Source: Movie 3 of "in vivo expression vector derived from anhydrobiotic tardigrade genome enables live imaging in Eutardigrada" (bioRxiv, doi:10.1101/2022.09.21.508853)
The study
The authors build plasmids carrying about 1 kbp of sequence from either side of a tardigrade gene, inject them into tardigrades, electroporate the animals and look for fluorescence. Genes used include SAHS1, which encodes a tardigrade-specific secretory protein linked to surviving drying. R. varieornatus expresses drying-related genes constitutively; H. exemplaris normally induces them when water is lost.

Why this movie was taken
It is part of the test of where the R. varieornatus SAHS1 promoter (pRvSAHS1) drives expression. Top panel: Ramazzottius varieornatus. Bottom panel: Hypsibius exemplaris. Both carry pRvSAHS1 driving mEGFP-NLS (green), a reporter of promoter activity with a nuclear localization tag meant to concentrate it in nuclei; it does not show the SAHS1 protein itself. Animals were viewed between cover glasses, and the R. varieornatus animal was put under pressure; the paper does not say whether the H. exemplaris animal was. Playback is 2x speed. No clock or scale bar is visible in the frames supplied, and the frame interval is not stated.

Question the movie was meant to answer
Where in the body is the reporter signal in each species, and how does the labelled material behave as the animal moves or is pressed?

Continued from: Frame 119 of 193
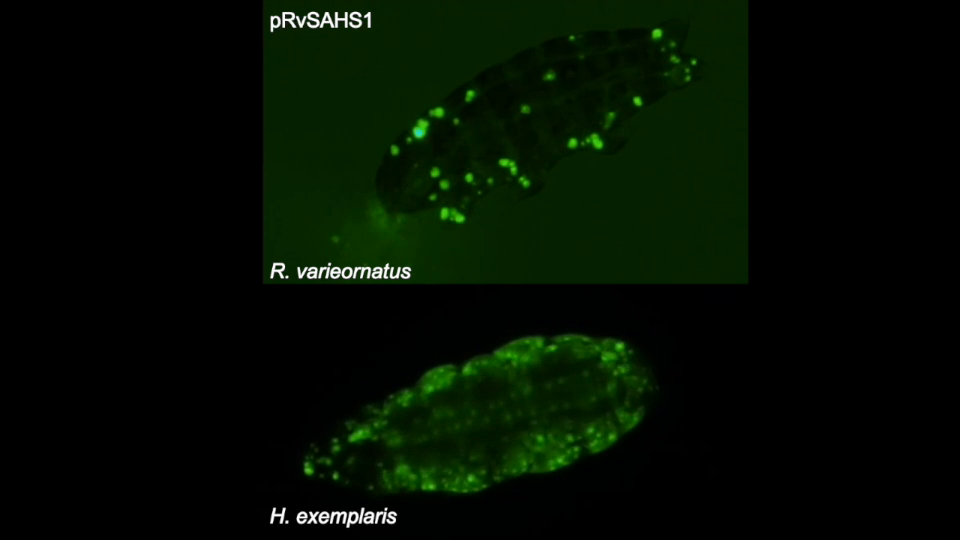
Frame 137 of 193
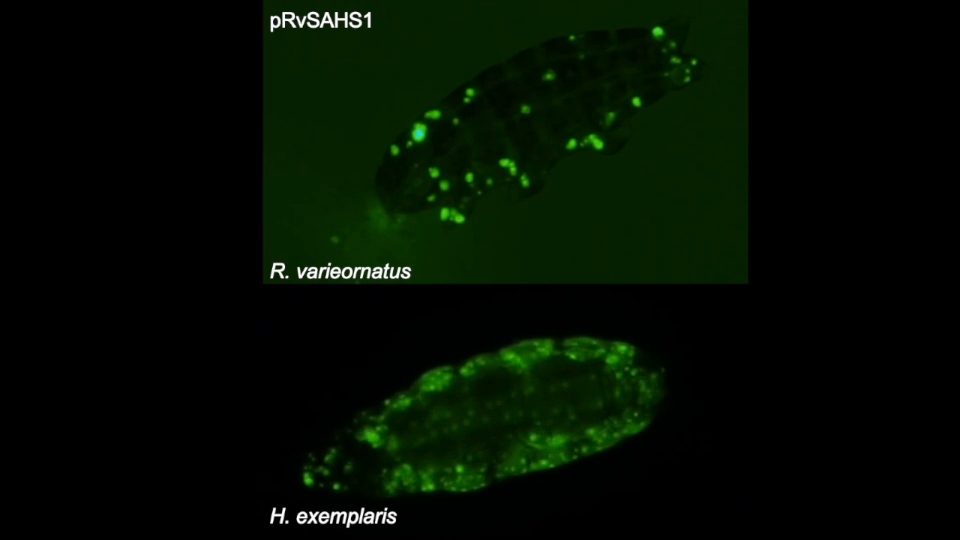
In H. exemplaris, cavity fluid is probably still shifting from the front toward the refilling rear. The rear margin extends a little further, mostly early in the interval, and the neck clump reverses its forward course, slipping tailward and compacting. The head keeps swinging gradually toward the near flank without lengthening. Along the near rear flank the notches smooth out and the labelled band thins, while one group of granules separates inward as a rounded lobe. On the far flank the rear masses part across a clearer gap. Relaxed hind-body muscle would let soft storage cells resettle this way, although a moving leg or changing depth could also create the inward lobe. The midline rows keep their spacing despite this, as an anchored layer should.

In R. varieornatus the queue is still stalled, with no new expulsion. The leading flank cell stays put while the cells behind creep headward and pack together, and a body further back resolves into two. Weak pressure or flow therefore seems to persist upstream, while the leading cell is probably lodged against the wall.

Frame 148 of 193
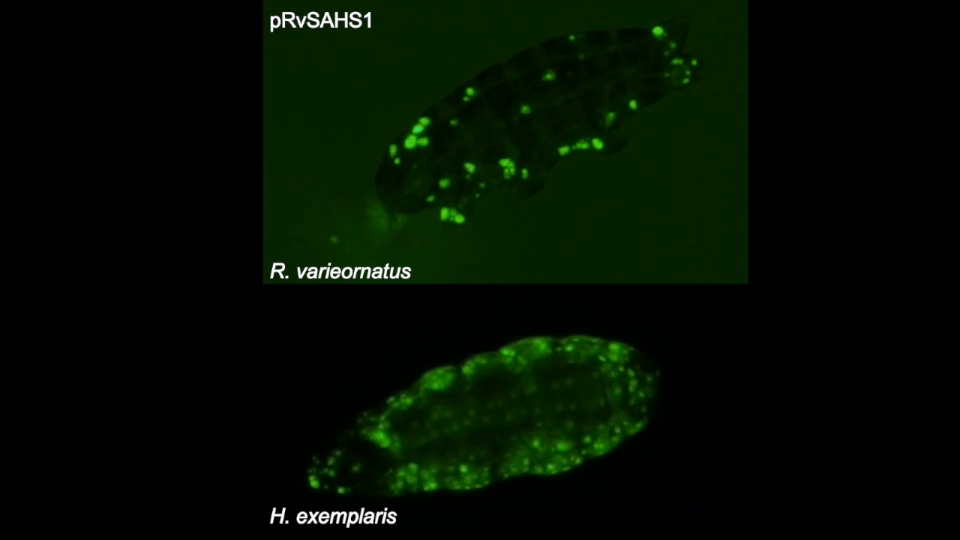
In R. varieornatus, cavity fluid again carries a labelled cell across the body, by the same route behind the head as the two smaller bodies earlier but larger and brighter, further evidence that some reporter-bearing cells are free. The cell inward of the front leg barely moves at first, then slides abruptly across and lodges beside the packed cells on the opposite flank. Muscle or epidermis could hardly travel that way, so this fits a storage cell drawn into a current feeding that flank. The packed cells creep headward and separate into distinct bodies, while one small body slips past them and past the leading cell, then stops just ahead of it. The leading cell hardly moves and nothing is expelled, so the upstream cells loosen but the flow does not carry them on to the outlet. Cells at the middle leg and hind leg also regroup, while mid-trunk bodies remain fixed.

H. exemplaris now draws in slightly at both ends, and the neck clump moves tailward. The near rear flank bulges as its inward lobe merges back into a broader band, suggesting that longitudinal contraction pushes fluid and soft cells sideways. The midline rows keep their spacing.

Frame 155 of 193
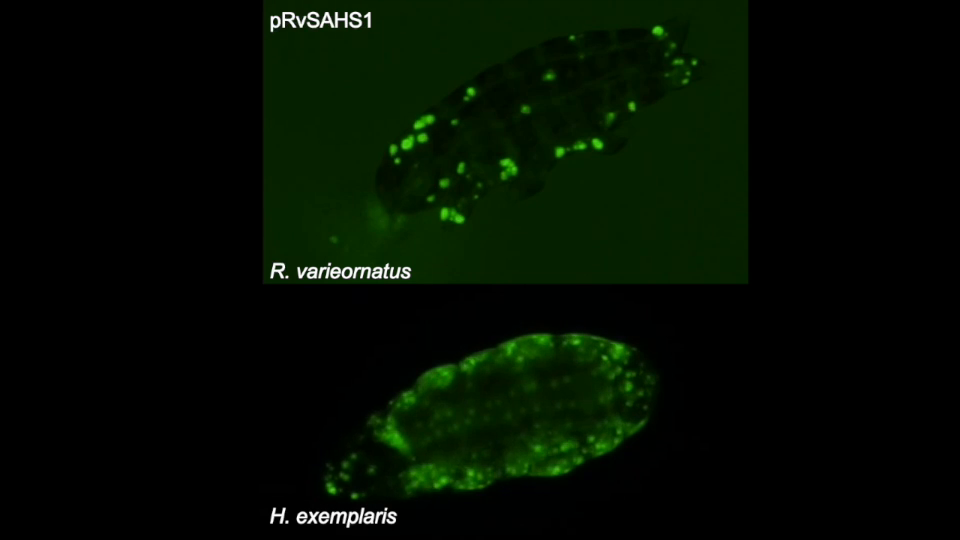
H. exemplaris now shortens mainly from the front: after a slow start its head draws steadily into the trunk, while the rear margin barely moves. Longitudinal muscles are probably contracting, and the displaced cavity fluid widens the rear trunk, whose far flank pushes slightly outward. The near front flank mass packs tailward into a blunter lobe, and the neck clump is drawn into an oblique band along the head–trunk boundary, as soft cells pressed against the body wall or a fold would be. Head spots retreat as a group and midline rows keep their spacing, so both still behave as anchored.

In R. varieornatus, nothing is visibly expelled and the leading cell stays put. The crowd behind it splits: one pair realigns along the wall slightly tailward while the lower cells separate. Inward of the front leg, one cell slides headward, and a loose neighbour joins the middle-leg cluster. Such mixed directions suggest local eddies or leg pressure, with little net flow reaching the leading cells.

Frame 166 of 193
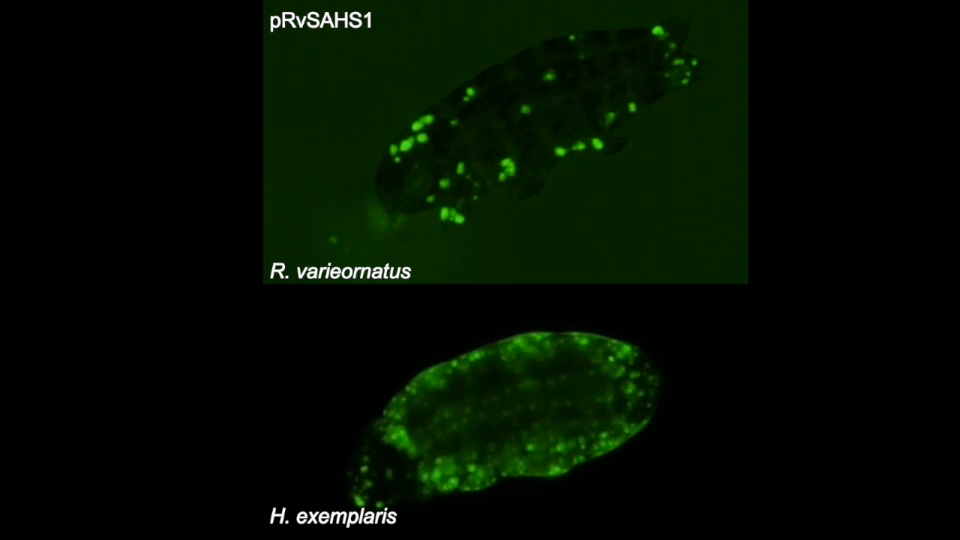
H. exemplaris keeps drawing its head into the trunk while bending it toward the near flank. The far flank lengthens in response: its folds open early in the interval, leaving the smooth curve of a stretched cuticle, whereas the near flank keeps its notch. Near-side longitudinal muscles are probably shortening while displaced cavity fluid fills out the relaxed far side, since the rear margin barely moves. The labelled mass at the far shoulder spreads into a thinner, granular band, while the near front mass packs into rounded clumps, fitting soft storage cells that take the shape of the space available. The head spots retreat in order but close up slightly, suggesting attachment to head tissue that is itself shortening or tilting. The midline rows keep their spacing.

In R. varieornatus, the queue remains stalled with no expulsion. Only small shifts occur: the pair along the front wall edges headward and one member of the middle-leg cluster slips outward, so residual flow or pressure is probably weak.

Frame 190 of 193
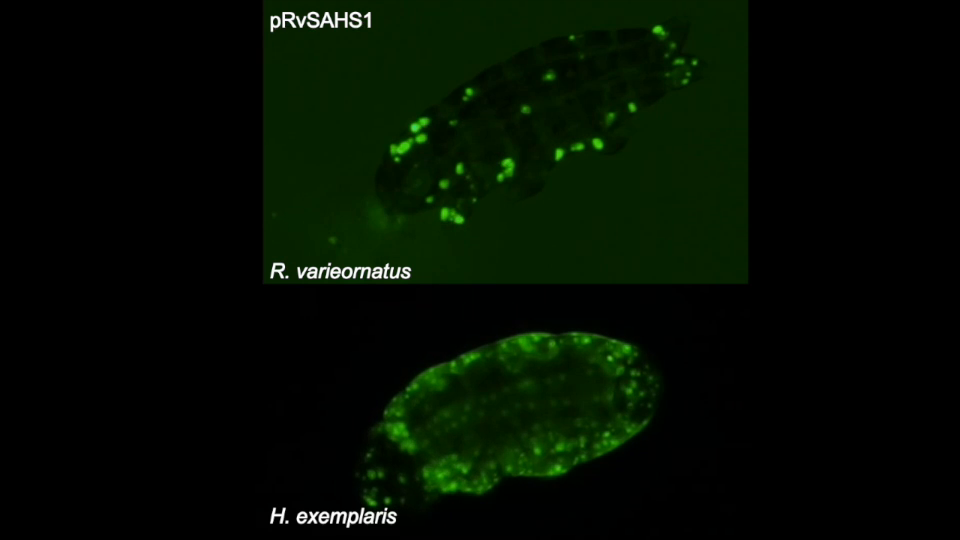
H. exemplaris draws its head further into the trunk for most of the interval, then stops near frame 184 and starts to move it out again; by the end about half of the interval's withdrawal has been undone. The rear margin stays almost fixed throughout. Longitudinal muscles in the front half are probably shortening at first and then partly relaxing. Soft tissue yields around them: the near front labelled mass merges into one broader lobe behind a deeper notch, and late in the interval the oblique neck band shortens into rounded clumps as a small indentation returns on the far flank. A rounded, darker-centred lobe also becomes clearer inside that flank, perhaps storage cells pressed around a leg base, though changing depth could reveal it. Head spots move in and out together while some change their alignment, as if the head tissue also turns, and the midline rows keep their spacing.

In R. varieornatus, only weak headward flow apparently persists. The front-wall pair creeps forward, and the next cell closes up on the leading one, which stays put short of the outlet. No cell is expelled, and the mid-trunk bodies remain fixed.

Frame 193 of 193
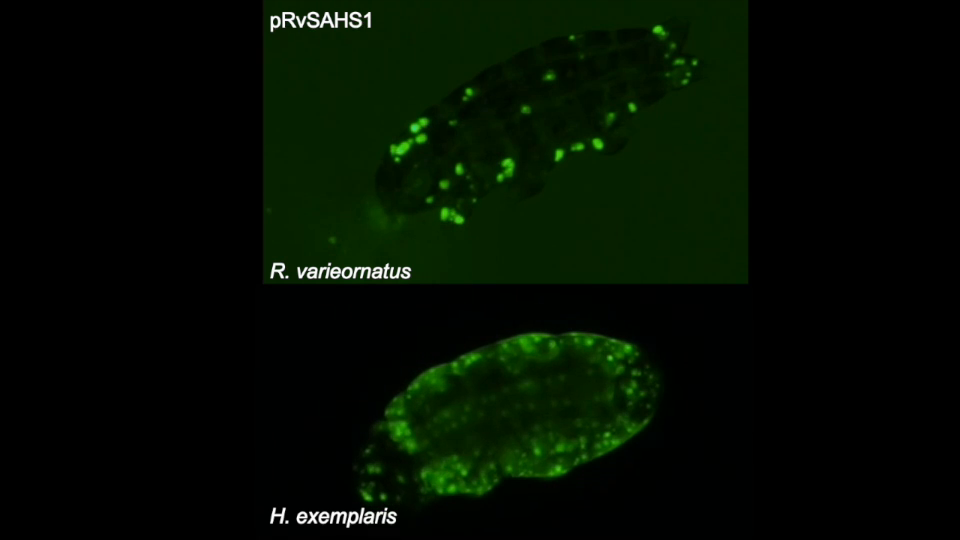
H. exemplaris continues moving its head out again: the head spots shift slightly outward and toward the far flank as a group, while a fold deepens at the far front shoulder and the rear margin stays still. Longitudinal muscles on that side are probably shortening, bending the front as in the earlier swing, and cavity fluid may help push the head out. The neck clumps and near front mass deform only slightly, and the midline rows keep their spacing.

In R. varieornatus, no labelled cell visibly changes place and none is expelled, so the driving flow has probably faded or the leading cells are lodged against the wall; only a faint speck outside drifts away. Over the whole movie, the bodies that crossed the cavity or left it support pRvSAHS1 activity in loose storage cells. The fixed mid-trunk bodies remain unidentified. In H. exemplaris, the deforming flank masses fit storage cells too, but the ordered spots suggest additional, anchored tissue, perhaps epidermis, where weaker SAHS1-driven expression has been reported (PMC10691207), or autofluorescence.

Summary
A tardigrade is a fluid-filled hydraulic body, in which muscle contraction or outside pressure moves cavity fluid and anything loose within it. In R. varieornatus the outline stays nearly fixed while separate reporter-positive bodies drift, mostly headward. Between frames 70 and 99, four bodies reach the presumed head end and vanish as bright material appears just outside, probably storage cells squeezed through an opening and ruptured; the first releases far more signal than the others. Two fainter bodies also vanish there without a clear streak. Labelled bodies twice cross behind the head from the front-leg side to the opposite flank: two small ones at about frames 75–81, which go on to the outlet and are the third and fourth expelled, and a brighter one at about frames 141–145. After frame 103 no further loss is seen; the leading cell on the front flank stops about an eighth of a body length short of the outlet while others collect behind it. Several mid-trunk bodies never move.

H. exemplaris moves actively. It withdraws its head (from about frame 20 to 45), swings it toward the far flank (about 52–87), then swings it back while extending it (about 88–111), refills its rear (about 113–137), withdraws the head again until about frame 184 and then begins to move it out. Flank masses bulge, thin and clump with each movement, while midline spots keep their spacing. No leak is visible. Frame numbers serve as times because no clock is shown.

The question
The movie answers it partly. In R. varieornatus, the reporter marks scattered bodies in the cavity, leg bases and hind end. Their headward drift, exit (frames 70–99) and crossings (frames 75–81 and 141–145) show that some are loose, strongly supporting storage cells, which is also what the authors' movie legend calls the ejected bodies; tardigrade storage cells are known to float freely in the cavity fluid (PMC10924213). No cell-type marker is shown, and the fixed mid-trunk bodies remain unidentified. In H. exemplaris, dense flank masses deform like soft storage cells (compare frames 70, 94 and 193), but no single cell is seen circulating freely. The head and midline spots behave as anchored. The authors report SAHS1-driven expression that is strongest in storage cells with some in epidermis (PMC10691207), so epidermis is a candidate for these spots, though autofluorescence is not excluded here. Nuclear confinement is not resolved in either species.

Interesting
1. In R. varieornatus, expulsion stops after four clear losses although labelled cells remain nearby (frames 103–193). The leading cell halts with clear space ahead, so a jam in front of it is unlikely; fading pressure, or cells lodged against the wall, fits better, but an opening plugged by something unlabelled is not excluded. Applying measured pressure while tracking cells and fluid tracer beads would separate these, and brightfield imaging would show whether the outlet is the mouth or a tear.

2. Mid-trunk bodies stay fixed while neighbours drift. Their immobility is clear, its cause is not: they may be adherent storage cells, another cell type such as epidermis, or cells pinned by the glass. Releasing the pressure, then adding membrane and cell-type markers, would distinguish these.

3. H. exemplaris shows dense signal while moving, so it is evidently not in the dried state. The R. varieornatus sequence may carry regulation that works without drying; my confidence is low, since handling stress or autofluorescence could contribute, and a 1 kbp fragment need not reproduce the native gene's pattern (PMC10691217). Uninjected and promoterless controls, plus the H. exemplaris SAHS promoter in both species before and after drying, would test this and also whether the ordered midline spots are reporter.

